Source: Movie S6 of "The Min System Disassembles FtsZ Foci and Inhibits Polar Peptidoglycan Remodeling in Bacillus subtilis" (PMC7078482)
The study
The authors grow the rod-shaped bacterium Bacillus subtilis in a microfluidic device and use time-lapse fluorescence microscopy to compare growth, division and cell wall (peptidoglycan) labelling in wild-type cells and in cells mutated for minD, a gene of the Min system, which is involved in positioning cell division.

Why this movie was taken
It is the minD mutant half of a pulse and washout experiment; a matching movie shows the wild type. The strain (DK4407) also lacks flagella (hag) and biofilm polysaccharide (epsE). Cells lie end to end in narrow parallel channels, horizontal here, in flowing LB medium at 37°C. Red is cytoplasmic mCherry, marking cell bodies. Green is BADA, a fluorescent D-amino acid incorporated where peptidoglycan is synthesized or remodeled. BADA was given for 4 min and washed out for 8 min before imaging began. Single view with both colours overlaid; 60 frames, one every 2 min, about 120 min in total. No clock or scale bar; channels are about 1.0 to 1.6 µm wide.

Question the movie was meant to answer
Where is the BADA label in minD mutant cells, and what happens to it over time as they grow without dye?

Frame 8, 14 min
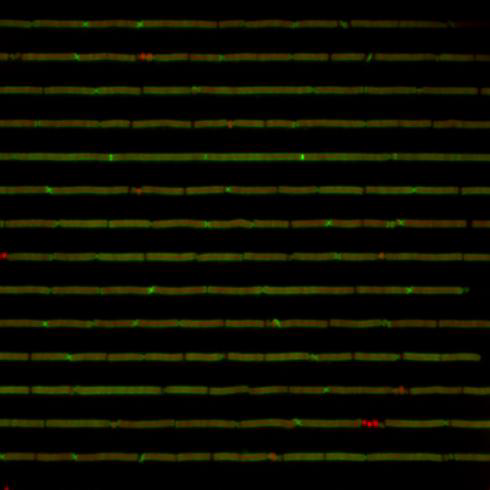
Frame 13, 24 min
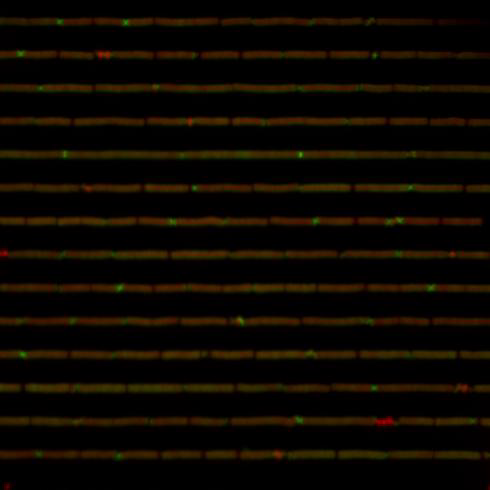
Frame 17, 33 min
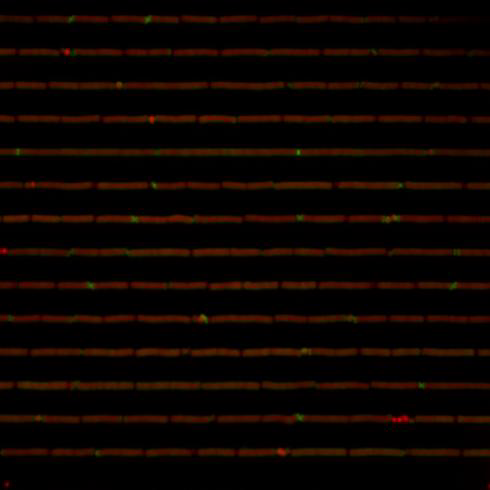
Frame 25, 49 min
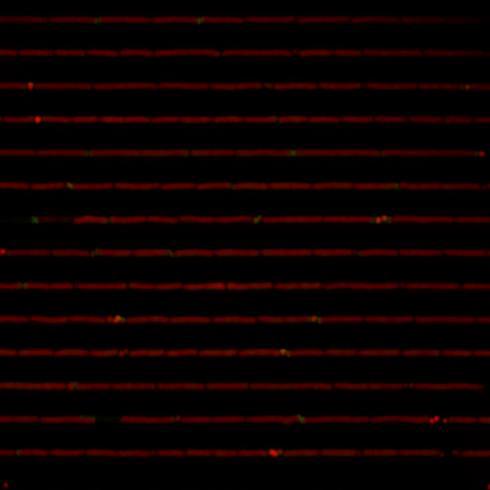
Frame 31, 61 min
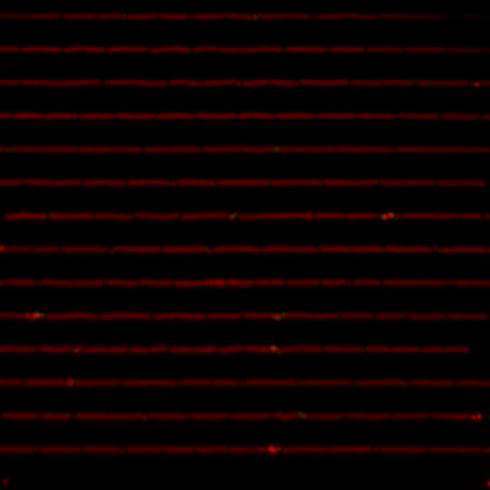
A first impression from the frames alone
Pulse-labelled poles do not keep their BADA in the minD mutant. Frames: septal bands turn into bright X-shaped junctions by about 14 min. Between about 20 and 61 min these dwindle to specks while the rods on both sides keep growing. Established knowledge: finished B. subtilis poles are usually considered nearly inert wall, so their label should be diluted little and last for generations. Inference: without MinD, division proteins that stay at new poles may keep driving peptidoglycan synthesis and removal there. My earlier comparison with the matching wild-type movie (halving in about 14 min against 9 to 10 min in the later window) points the same way. Bleaching was not measured, and earlier windows did not differ clearly.

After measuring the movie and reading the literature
Pole label fades in mutant and normal cells
Cell-wall label at the ends of minD mutant bacteria fades within about an hour, but so does label at wild-type ends, and whether ordinary mutant ends fade somewhat faster rests on only 9 tracked spots and on how they are selected.

Not tested, because the movies hold no control for it: bleaching, fresh labelling of old poles, and FtsZ together with BADA. The cause of the fading is therefore open.

What is seen: in minD chains given a short BADA pulse, labelled division planes open into X- or Y-shaped junctions by about 16-30 min, then shrink to specks by about an hour while the rods grow. Of 38 tracked foci, 23 faded in view and 15 left the field. The display has a floor subtracted (about 17 grey levels), so the end of the fade looks too abrupt. Foci that remain trackable still outlast the side wall: their ratio to the body rises from 1.36 to 2.4-2.8.

Wild-type poles fade too: 68 of 93 foci faded in view, and survival does not differ between strains (log-rank z = -0.63; 18% against 21% visible at frame 40). Decay over frames 10-31, offset restored, is 0.0244/min in minD (13 foci) and 0.0220/min in wild type (37), a difference the data cannot resolve. Early frames show none.

A last check cut the other way. Some minD foci have a red bead, probably minicells, which the paper says keep label; 4 of 11 foci reaching frame 31 are of this kind, against 0 of 32 in wild type. With them removed, ordinary minD junctions fade faster: 0.0308 (9 foci) against 0.0220 (35) over frames 10-31, and 0.0344 (8) against 0.0150 (34) over frames 21-31. Depending on window and offset the interval for the difference just includes or just excludes zero; without the offset it includes zero, and the log-rank test gives only z = 0.89. The split was made afterwards, many variants were tried, and wild-type focus jumps. So I moved from 'not supported' to 'cannot tell', leaning neither way strongly.

The paper already carries the general message: faster BADA loss per cell in minD, lasting poles in wild type, flat minD label, and persistence mainly in minicells. It offers MinJ and RodZ as the route, where the reader proposed retained division proteins. FtsZ foci are numerous in minD chains, but nothing here links them to label loss. I found no per-pole curve or bleaching control in it.

Verdict: fading confirmed in both strains; a faster loss at ordinary minD poles is about 45% likely, its proposed mechanism about 15% and untested. Raw images, steady focus, bleach correction and minicells scored separately would decide it.

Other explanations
1. Faster loss at minD poles (first half of the reader's reading). For: the bead-excluded comparison above; point estimates are faster in minD in all four later windows with bead foci removed, whatever the offset; the paper's general conclusion. If imaging settings matched, as Methods state for direct comparisons, bleaching should be equal and would not make a difference. Against: all-foci rates, early frames and log-rank tests show none; only 5-17 minD foci per later window; wild-type focus jumps. About 45% that some real difference exists. 
2. Retained division proteins cause it (second half). Seen: FtsZ foci are numerous in minD chains (S4; Fig 1B). Untested: any link to label loss. About 15%. 
3. Photobleaching as the dominant cause of the fade. For: both strains fade alike early. Against: excess over flanks hardly falls in minD in frames 6-16 (0.0016/min), though changing flanks weaken that. About 35%. 
4. Growth dilution alone. Elongation 0.0187/min against body decay 0.038/min in minD: about half of the side-wall loss; it does not explain poles, which elongate little (established view, not measured here). 
5. Minicells carry much of the lasting minD signal. 4 of 11 minD foci reaching frame 31 have a red bead, 0 of 32 in wild type. Supported as a part, and already stated in the paper.

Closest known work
PMC7078482 (source paper, opened; the only paper opened): same movies and the same general claim that Min restricts polar wall remodelling. It measures label per cell; left over is a per-pole comparison, which here is inconclusive. PMC3445799 (Bacillus mycoides, new peptidoglycan at poles; listing only, not opened): polar label in another Bacillus, no minD in what was shown. PMC3927310 (DivIVA dynamics; listing only, not opened): Min recruitment, not wall turnover. Four searches showed no per-pole pulse-chase in a minD mutant.

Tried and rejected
My first verdict, 'not supported', was withdrawn after the bead-excluded test. Background-subtracted excess as sole measure: rejected, since flanks fall and clip. Unrestored offset: kept as a bound. The stray curved wild-type cell as a bleaching control (mean green 74 to 7.6 over frames 1-21): rejected, since it joins a growing chain and grows later. Wild-type frames 14, 15 and 18-20 were dropped from the frame 10-31 fits because of frame-wide dips. The reader's halving times (9-10 min against 14) were not reproduced: bead-excluded, offset-restored values for frames 21-31 are about 20 against 46 min, in the same direction. S4 was not quantified.

